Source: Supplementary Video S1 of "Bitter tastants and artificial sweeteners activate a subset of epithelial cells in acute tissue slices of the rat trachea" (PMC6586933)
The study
The authors cut acute 200 µm slices of trachea from neonatal (P5–P7) Wistar rats, which keep the native tissue organization, and use confocal calcium imaging to test whether tracheal epithelial cells respond to bitter tastants and artificial sweeteners.

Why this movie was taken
It is part of the basic description of the slice preparation, before any tastant is tested; ATP is the control stimulus for cell viability. The slice, from the membranous region of the trachea, is loaded with the calcium dye Cal-520AM (green, brighter when calcium rises) and stimulated with 30 µM ATP for 10 s through a perfusion system; new solution takes about 4 s to reach the slice after the valve opens. When ATP is applied within the movie is not stated. Left: Cal-520 fluorescence. Right: bright-field view of the same field. Arrows added by the authors mark two ciliated cells. The printed clock runs from 1 to 47 s, about one frame per second. Scale bar 10 µm.

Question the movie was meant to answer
What do the cells of the slice look like, do their cilia move, and does fluorescence change with ATP, and if so, when and where?

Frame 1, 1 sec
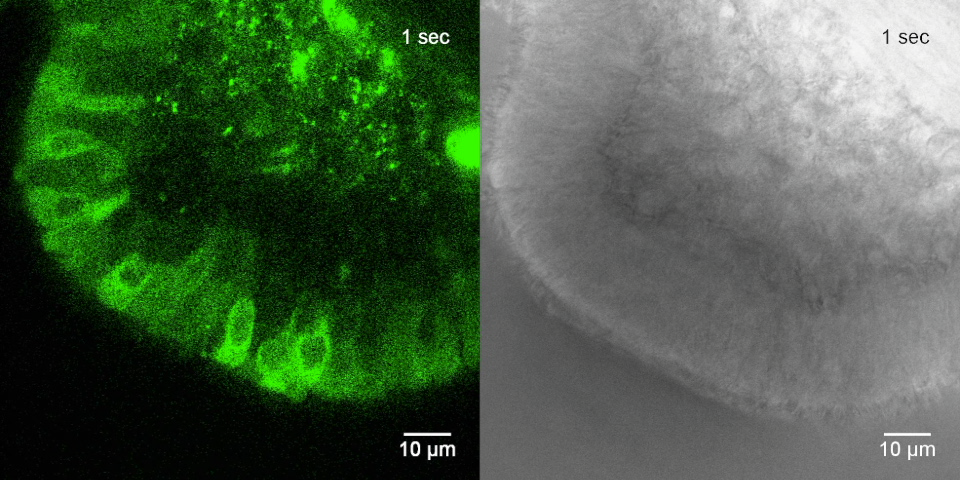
This is the airway lining, a pseudostratified epithelium whose ciliated cells sweep mucus along the lumen, with secretory cells supplying the mucus and basal cells renewing the sheet. It keeps its native arrangement here: tall, radially aligned cells curve along the dark, open lumen, their apical ends bearing a fine fringe in bright field that fits cilia, while the irregular tissue behind them is probably lamina propria.

In other airway preparations, extracellular ATP binds purinergic receptors, largely Gq-coupled P2Y2, so that IP3 releases calcium from the endoplasmic reticulum; P2X channels can add calcium entry. The rise speeds ciliary beating and promotes secretion. ATP therefore tests whether cut, dye-loaded cells can still signal.

At 1 s the epithelium appears to be at rest, though one frame cannot establish a baseline. Most cells show dim Cal-520 signal, and several stand out with bright cytoplasm around a darker oval, probably the nucleus, and a bright apical end toward the lumen. Because Cal-520 is a single-wavelength dye, these cells may simply have taken up more of it rather than hold higher calcium. The very bright bodies and specks in the deeper tissue could be damaged cells or trapped dye. Ciliary beating cannot be judged from a still.

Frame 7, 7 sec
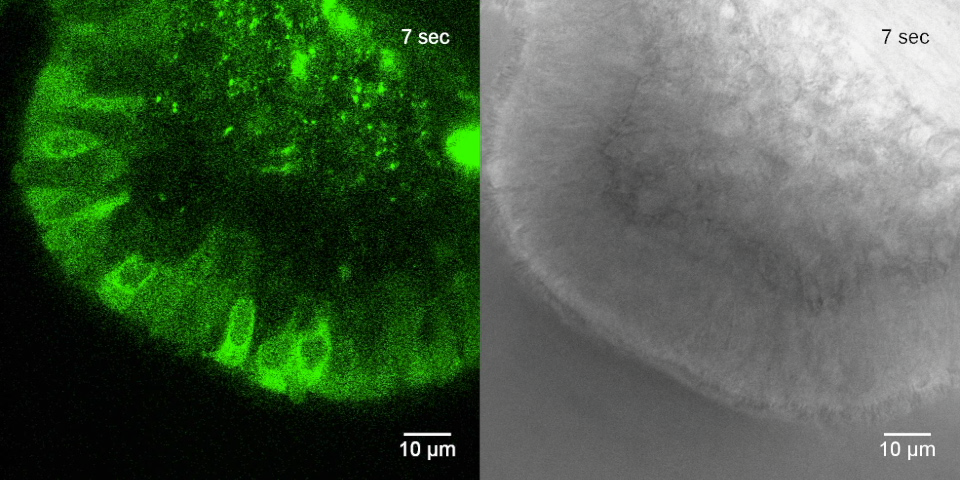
Most of the epithelium holds a steady resting calcium level, but at least two cells fire brief spontaneous transients before any ATP label appears. In a dim columnar cell beside a bright-outlined cell, Cal-520 signal rises by about a third at 3 to 4 s and is nearly back by 5 s. A small cell near the base of the epithelium, farther along the fold, brightens by about two thirds at 4 s and then fades over some four seconds. Neither flash spreads to neighbours, so each cell has probably released calcium on its own. Any later response to ATP must therefore be judged against this background activity.

The bright cells stay constant, so they are not caught in a brief transient. Greater dye uptake or stably higher calcium remains possible. The bright bodies in the deeper tissue hardly change beyond a slight fading, as expected of damaged cells or trapped dye.

In bright field, the apical fringe changes its fine texture between frames while the tissue behind it stays in place, which suggests beating cilia. Airway cilia beat at about 10 Hz (human adenoid cells, PMC3581098), so one frame per second cannot give their frequency or stroke.

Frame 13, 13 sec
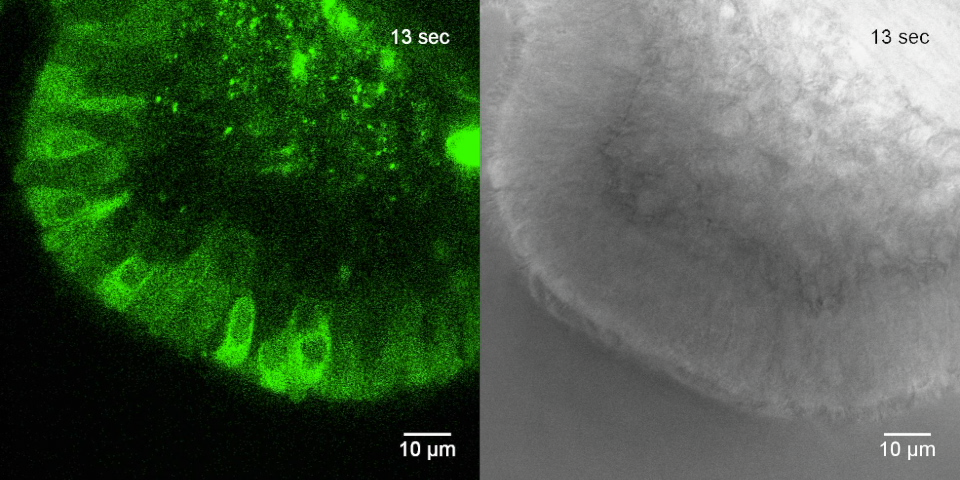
The epithelium rests with no new transient between 7 and 13 s. The small cell near the base that flashed earlier loses the last of its extra Cal-520 signal by about 9 to 10 s, while the columnar cells, dim and bright, stay level apart from noise and very slow fading. The tissue is also mechanically still, so this is a clean baseline. P2Y-driven release usually follows ATP arrival within seconds, so effective ATP has probably not reached these cells, or has only just done so.

The cilia, meanwhile, keep moving without a visible calcium rise. In bright field the apical fringe changes shape from frame to frame in a band about 3 µm deep, and by 13 s part of it arches away from the cell surface into the lumen. This fits basal beating, which in airway cells continues at resting calcium; whether its rate changes cannot be read at this sampling.

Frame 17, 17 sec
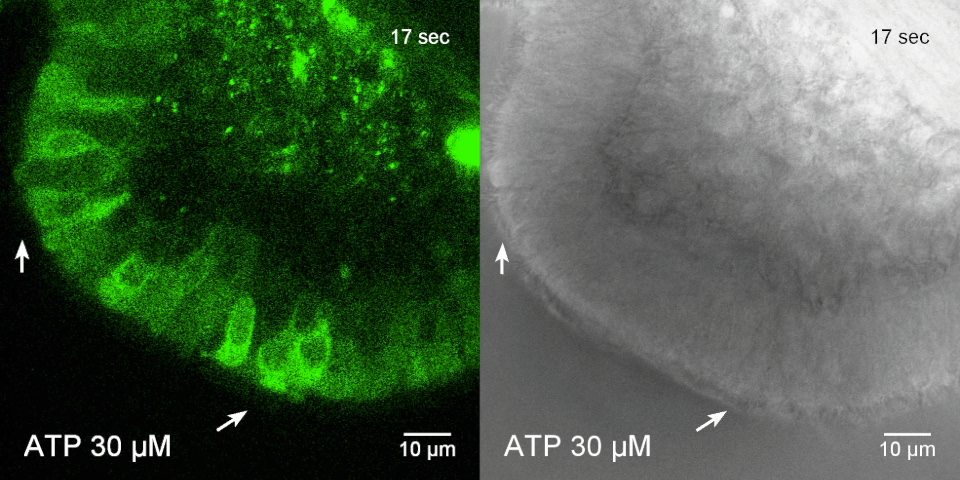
The epithelium is still at resting calcium, although the ATP label has now been on since 15 s. Cal-520 signal rises in neither the dim columnar cells nor the bright ones, and cell outlines stay where they were. If the label marks valve opening, ATP should reach the slice at about 19 s, so silence at 17 s is expected. If it marks arrival, the cells are probably still in the short lag needed for P2Y receptors to generate IP3 and release stored calcium. The frames before 15 s are then most likely baseline, which makes the flashes at 3 to 6 s spontaneous.

The arrows, new at 17 s, point to the apical borders of two ciliated cells: one on the side of the fold, and one lower down whose apical end is among the brightest in the section. The fringe continues to change shape and now lies closer to the surface than at 13 s, consistent with cilia beating without a calcium rise.

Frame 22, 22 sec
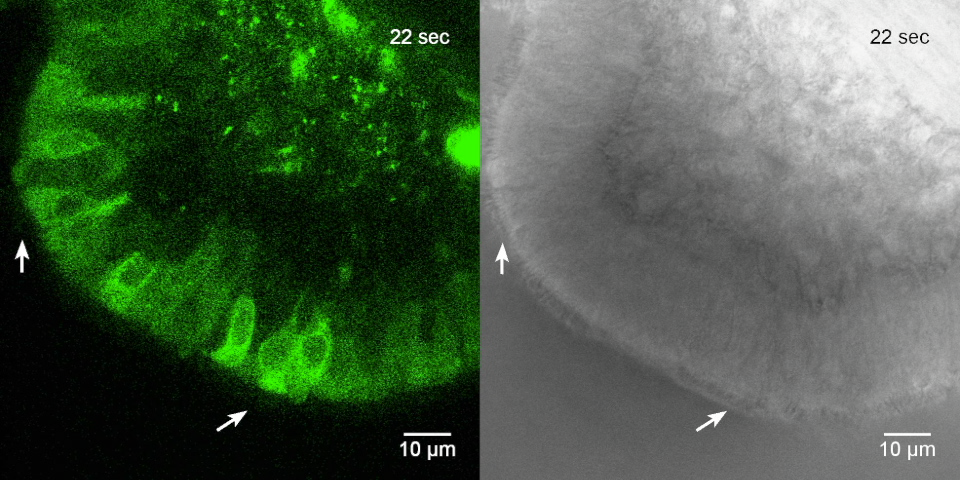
The epithelium starts to move as a tissue before calcium clearly rises. From 21 to 22 s the side of the fold begins to push toward the lumen, and cells leave or enter the optical section: the deeper tissue and some side cells dim by about a tenth and nuclear outlines change. Apical borders also gain a little Cal-520 signal, but the pattern follows the moving edge, so no calcium response is convincing yet.

This movement begins 2 to 3 s after the expected ATP arrival. In rat trachea, ATP causes a transient, epithelium-independent smooth muscle contraction (PMC1325041), and the membranous wall carries that muscle, so contraction is a plausible cause. A pressure change as the perfusion switches would look similar.

The ATP label is gone by 21 s, after only about 6 s, so it does not span the stated 10 s pulse and cannot be read as the exact exposure. If it came on with valve opening, ATP reached the slice near 19 s and the cells have had only about 3 s for ATP to diffuse in, bind receptors and generate IP3. The apical fringe keeps changing texture, consistent with cilia beating at resting calcium.

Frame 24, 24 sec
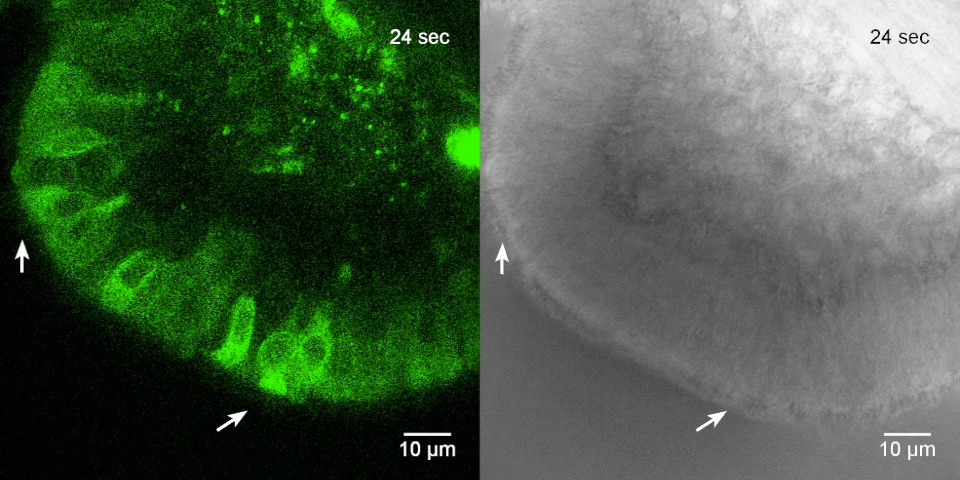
The first cells now raise their calcium, while the whole fold is still being pushed toward the lumen. At 24 s a dim columnar cell next to the bright pair steps up by about a quarter between one frame and the next, in a part of the fold that has hardly moved. The apical end of the arrowed ciliated cell on the side also brightens, by about 20 to 30%. The lower arrowed cell's apical end is slightly brighter, but there a small rise cannot yet be separated from movement of the border.

The rest of the change along the side of the fold is mechanical: nuclear ovals sharpen, two dark ovals appear in a dim cell between brighter neighbours, and a long basal process fades, as expected when cells slide through the optical section. The other bright cells stay nearly constant, and no wave spreads.

If ATP arrived near 19 s, the first rises come after about 5 s, a plausible lag for ATP to penetrate the slice and for IP3 to build up. The apical fringe keeps changing texture, consistent with continued ciliary beating.

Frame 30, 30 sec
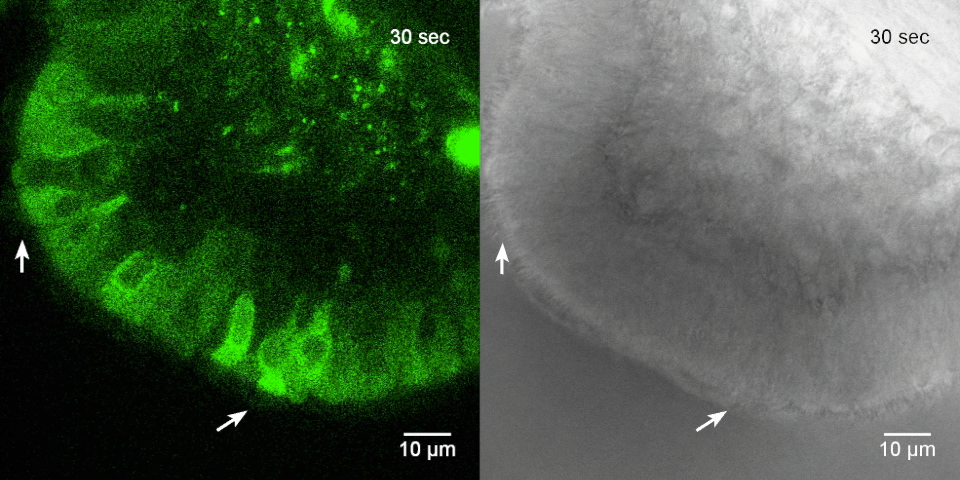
The epithelium is now responding cell by cell: at least seven cells raise Cal-520 signal between 24 and 30 s, each at its own moment. In the arrowed ciliated cell on the side of the fold, apical signal roughly doubles at 26 s and has lost half of that rise by 29 s. A cell farther along the fold flashes for a single frame at 25 s. The dim columnar cell that fired spontaneously at 4 s fires again near 27 s, about twice as strongly. The lower arrowed cell peaks at 27 to 28 s, by about half at its apical border, and cells at the upper side of the fold peak around 30 s. No front links these times, so separate responses with different ATP access or sensitivity are likelier than a spreading wave.

Both arrowed cells also show signal beyond the apical border, at least doubled over the lumen beside them at 26 to 28 s while open lumen elsewhere stays dark. This fits calcium rising in the cilia, as the authors' legend says; in ependymal cells, cytoplasmic calcium rapidly equilibrates into motile cilia (PMC4714969). Blur from the brighter cytoplasm could add to it.

With arrival near 19 s, lags of 5 to 11 s fit ATP acting through P2Y receptors and IP3-driven calcium release. Single spontaneous flashes are possible, but two in the first 14 s contrast with this cluster. The side of the fold now stands about 1 µm farther into the lumen than before. The fringe keeps moving; any faster beating is unresolved.

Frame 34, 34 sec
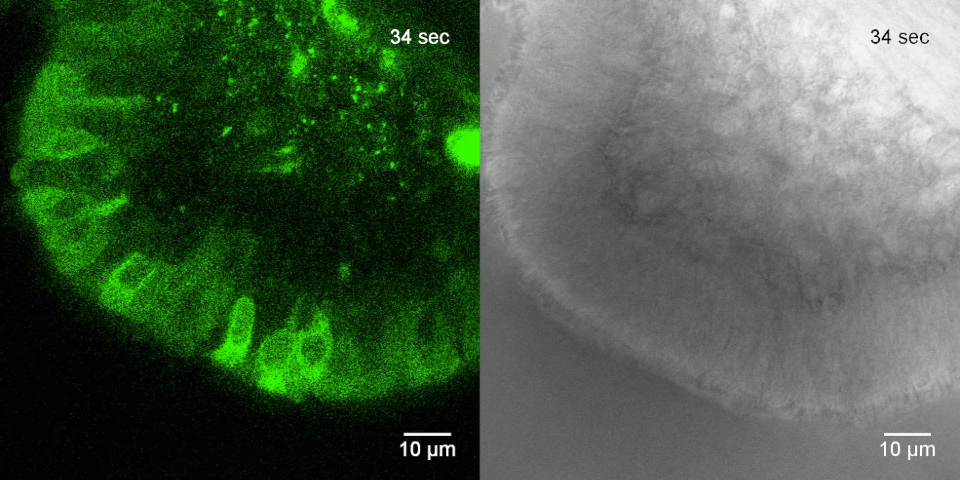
The epithelium is winding down, but one more cell responds first. At 31 s a dim cell between the two responders on the side of the fold brightens by about three quarters at its apical end and then fades over the next few seconds; neighbours on either side had peaked 4 to 5 s earlier, so the order does not follow a simple wave. The upper side of the fold declines from its 30 s peak, the arrowed cell on the side is close to rest by 34 s, and the lower arrowed cell decays more slowly, still slightly raised at its apical border.

If ATP arrived near 19 s and stayed for the stated 10 s, washout would begin around 29 s. The side cell lost half of its rise by then, so calcium pumping into the ER and out of the cell, perhaps with receptor desensitization, probably ends the transient while ATP is still present. The late and slow cells could reflect delayed penetration or slower clearance. No cell oscillates.

The fold stays displaced toward the lumen, which keeps apical borders slightly brighter than at the start without meaning raised calcium. The apical fringe still changes shape, so ciliary motion continues as calcium falls.

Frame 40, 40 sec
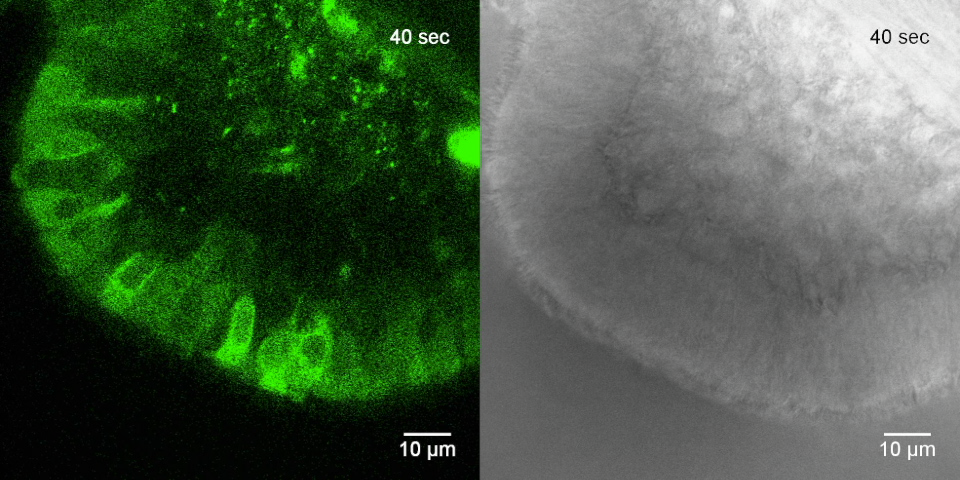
The epithelium returns toward its resting calcium level from 34 to 40 s. The lower arrowed cell and the late responders on the side of the fold lose most of their remaining Cal-520 signal, the dim columnar cells only flicker, and no new transient or wave appears. If ATP arrived near 19 s and lasted 10 s, these frames fall after washout, so the absence of a late plateau or repeated spikes means that calcium clearance has held in the cells that responded. The side of the fold is still pushed slightly toward the lumen but begins to ease back, which accounts for the small changes in cell outlines.

Many cells in the section have shown no clear transient. In other cells, 30 µM ATP is well above what P2Y2 receptors need, so weak sensitivity alone is an unlikely reason. Local ATP breakdown by ectonucleotidases, slow penetration, few receptors or poor dye loading could each contribute, and this movie cannot separate them.

The apical fringe still changes texture between frames, consistent with cilia continuing to beat at resting calcium.

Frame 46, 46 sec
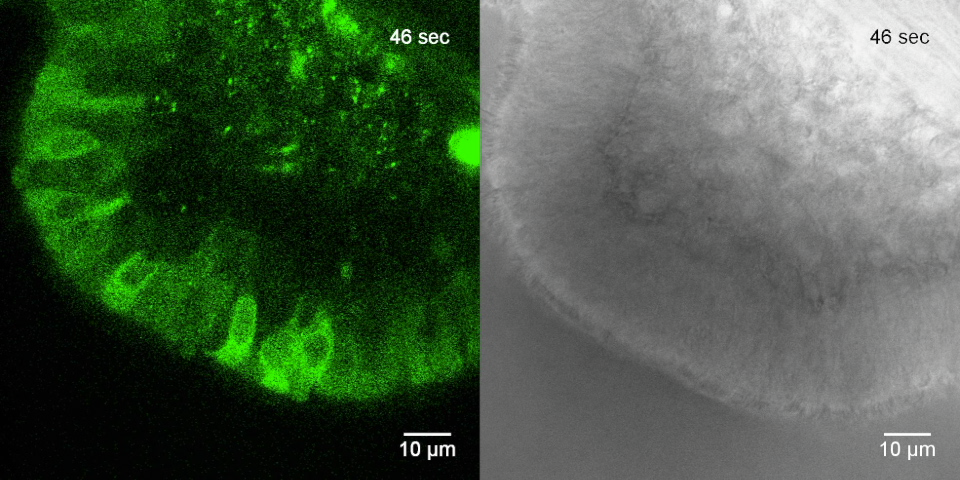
The epithelium remains at resting calcium from 40 to 46 s, and the fold relaxes: its side and lower borders draw back from the lumen toward their starting position, taking the last excess apical signal with them. No responder rises again. Calcium has stayed low for more than 10 s after the last transient, so the ER and plasma-membrane pumps have probably restored the resting level and there is no sign of the slow calcium overload expected in dying cells. A slow return of the tissue fits relaxation after a contraction, though the end of a flow disturbance would also do.

The bright cells are not all alike. Three of them stayed within a few per cent through the ATP period and afterwards, which favours stronger dye loading, perhaps in a different cell type, though a saturated dye could hide a small rise. The lower arrowed cell, equally bright, is ciliated and did respond at its apical end, so brightness alone does not mark an unresponsive type. Steady dye retention also argues for intact membranes.

The apical fringe still changes texture, so cilia appear to move before, during and after the transients. Whether the calcium rise sped their beating remains unresolved, and without a second ATP pulse, the responders' recovery of sensitivity cannot be judged.

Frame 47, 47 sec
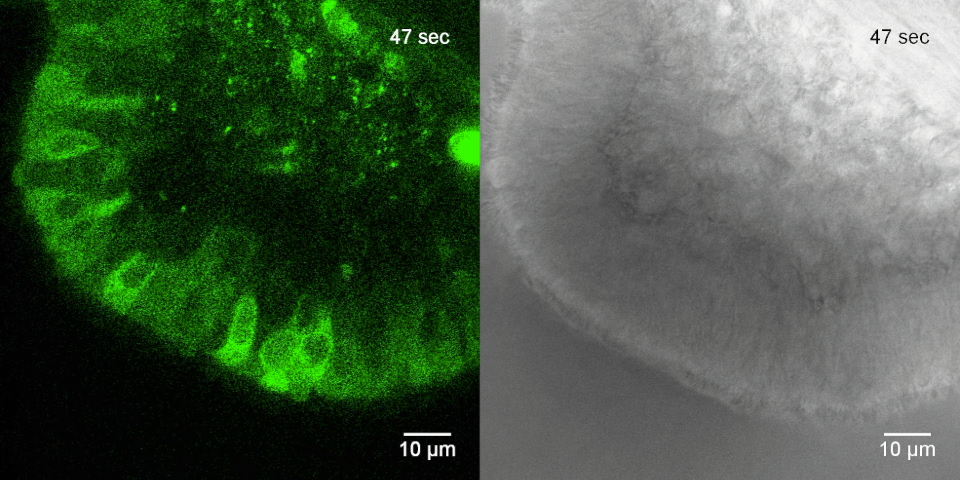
The epithelium ends the movie at resting calcium: from 46 to 47 s no earlier responder brightens, and no new transient or wave appears. Cell borders shift slightly without a matching rise in cytoplasmic Cal-520 signal, as the tissue finishes settling back.

Over the whole record, at least eight cells rose once between 24 and 31 s, including both arrowed ciliated cells, against two isolated spontaneous flashes at 3 to 6 s and none after 35 s. That clustering after the ATP label fits purinergic calcium release followed by clearance. Because the tissue moved at the same time, one trial without a vehicle control cannot exclude a response to flow or stretch. The responders evidently retain working calcium release and clearance, whereas silence elsewhere does not prove that those cells are unresponsive or damaged. The apical fringe still changes texture, so the cilia probably keep beating at resting calcium.

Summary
The tracheal epithelium lines the airway with tall columnar cells. Ciliated cells move mucus; in other airway preparations, ATP acts on purinergic receptors, largely P2Y2, so that IP3 releases stored calcium, which speeds ciliary beating and promotes secretion. Most cells rested from 1 to 20 s, but two fired isolated spontaneous transients at 3 to 6 s. The ATP label was on from 15 to 20 s. From 21 s the side of the fold pushed about 1 µm toward the lumen, perhaps by smooth muscle contraction or a flow change, and drew back by the end. Calcium rose from 24 s: at least eight cells responded once each by 31 s, at staggered times and without a wave. The arrowed ciliated cell on the side roughly doubled its apical Cal-520 signal at 26 s; the lower arrowed cell rose by about half at 27 to 28 s and decayed more slowly. Signal also increased beyond both apical borders, where the cilia are. From 35 s no cell fired again, probably because pumps returned calcium to the ER and out of the cell. The apical fringe changed texture throughout, consistent with beating cilia.

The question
The movie answers most of it. Cell appearance is clear: columnar cells in native arrangement, some strongly fluorescent around dark nuclei, with a ciliary fringe (1 s onward). The cilia very probably move, since the fringe changes between successive frames while tissue behind it is still, but one frame per second cannot give beat frequency or show acceleration. Fluorescence does change after ATP: from 24 s, peaking in different cells between 24 and 31 s, mostly over by 34 s and near rest by 40 s. It is strongest at the apical ends of the arrowed ciliated cells and appears in their ciliary zone. If the label marks valve opening, the lag from arrival near 19 s is 5 to 12 s. The cluster exceeds the spontaneous activity, but one trial without a vehicle control cannot exclude an effect of flow or stretch.

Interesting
1. Cells respond one at a time, without a visible wave, and one responder had fired spontaneously before ATP. Cells may differ in receptors, ATP access, ectonucleotidase activity or excitability, and gap-junction spread may be weak. The staggering is fairly sure, the cause unknown. Test with longer baselines, vehicle pulses, ATPγS (resists hydrolysis), ionomycin to check the dye, and a P2Y2 antagonist.

2. Three bright cells keep their signal through the ATP period, while an equally bright ciliated cell responds. The silent ones could be a distinct type that takes up more dye, perhaps secretory or chemosensory, or have high resting calcium. Their constancy is fairly sure, their identity a guess. Test by staining the same slice afterwards for cell-type markers and by using a ratiometric calcium dye.

3. Calcium seems to rise in the cilia as well as the cytoplasm, and the fold moves just before the calcium rises. In ependymal cells cytoplasmic calcium equilibrates rapidly into motile cilia (PMC4714969), and ATP transiently contracts rat trachea (PMC1325041). Confidence is moderate for the cilia, because blur and border movement add signal, and low for contraction, because flow could push the tissue. Test with a cilia-targeted sensor and fast imaging alongside beat frequency, and with vehicle pulses and a contraction blocker.

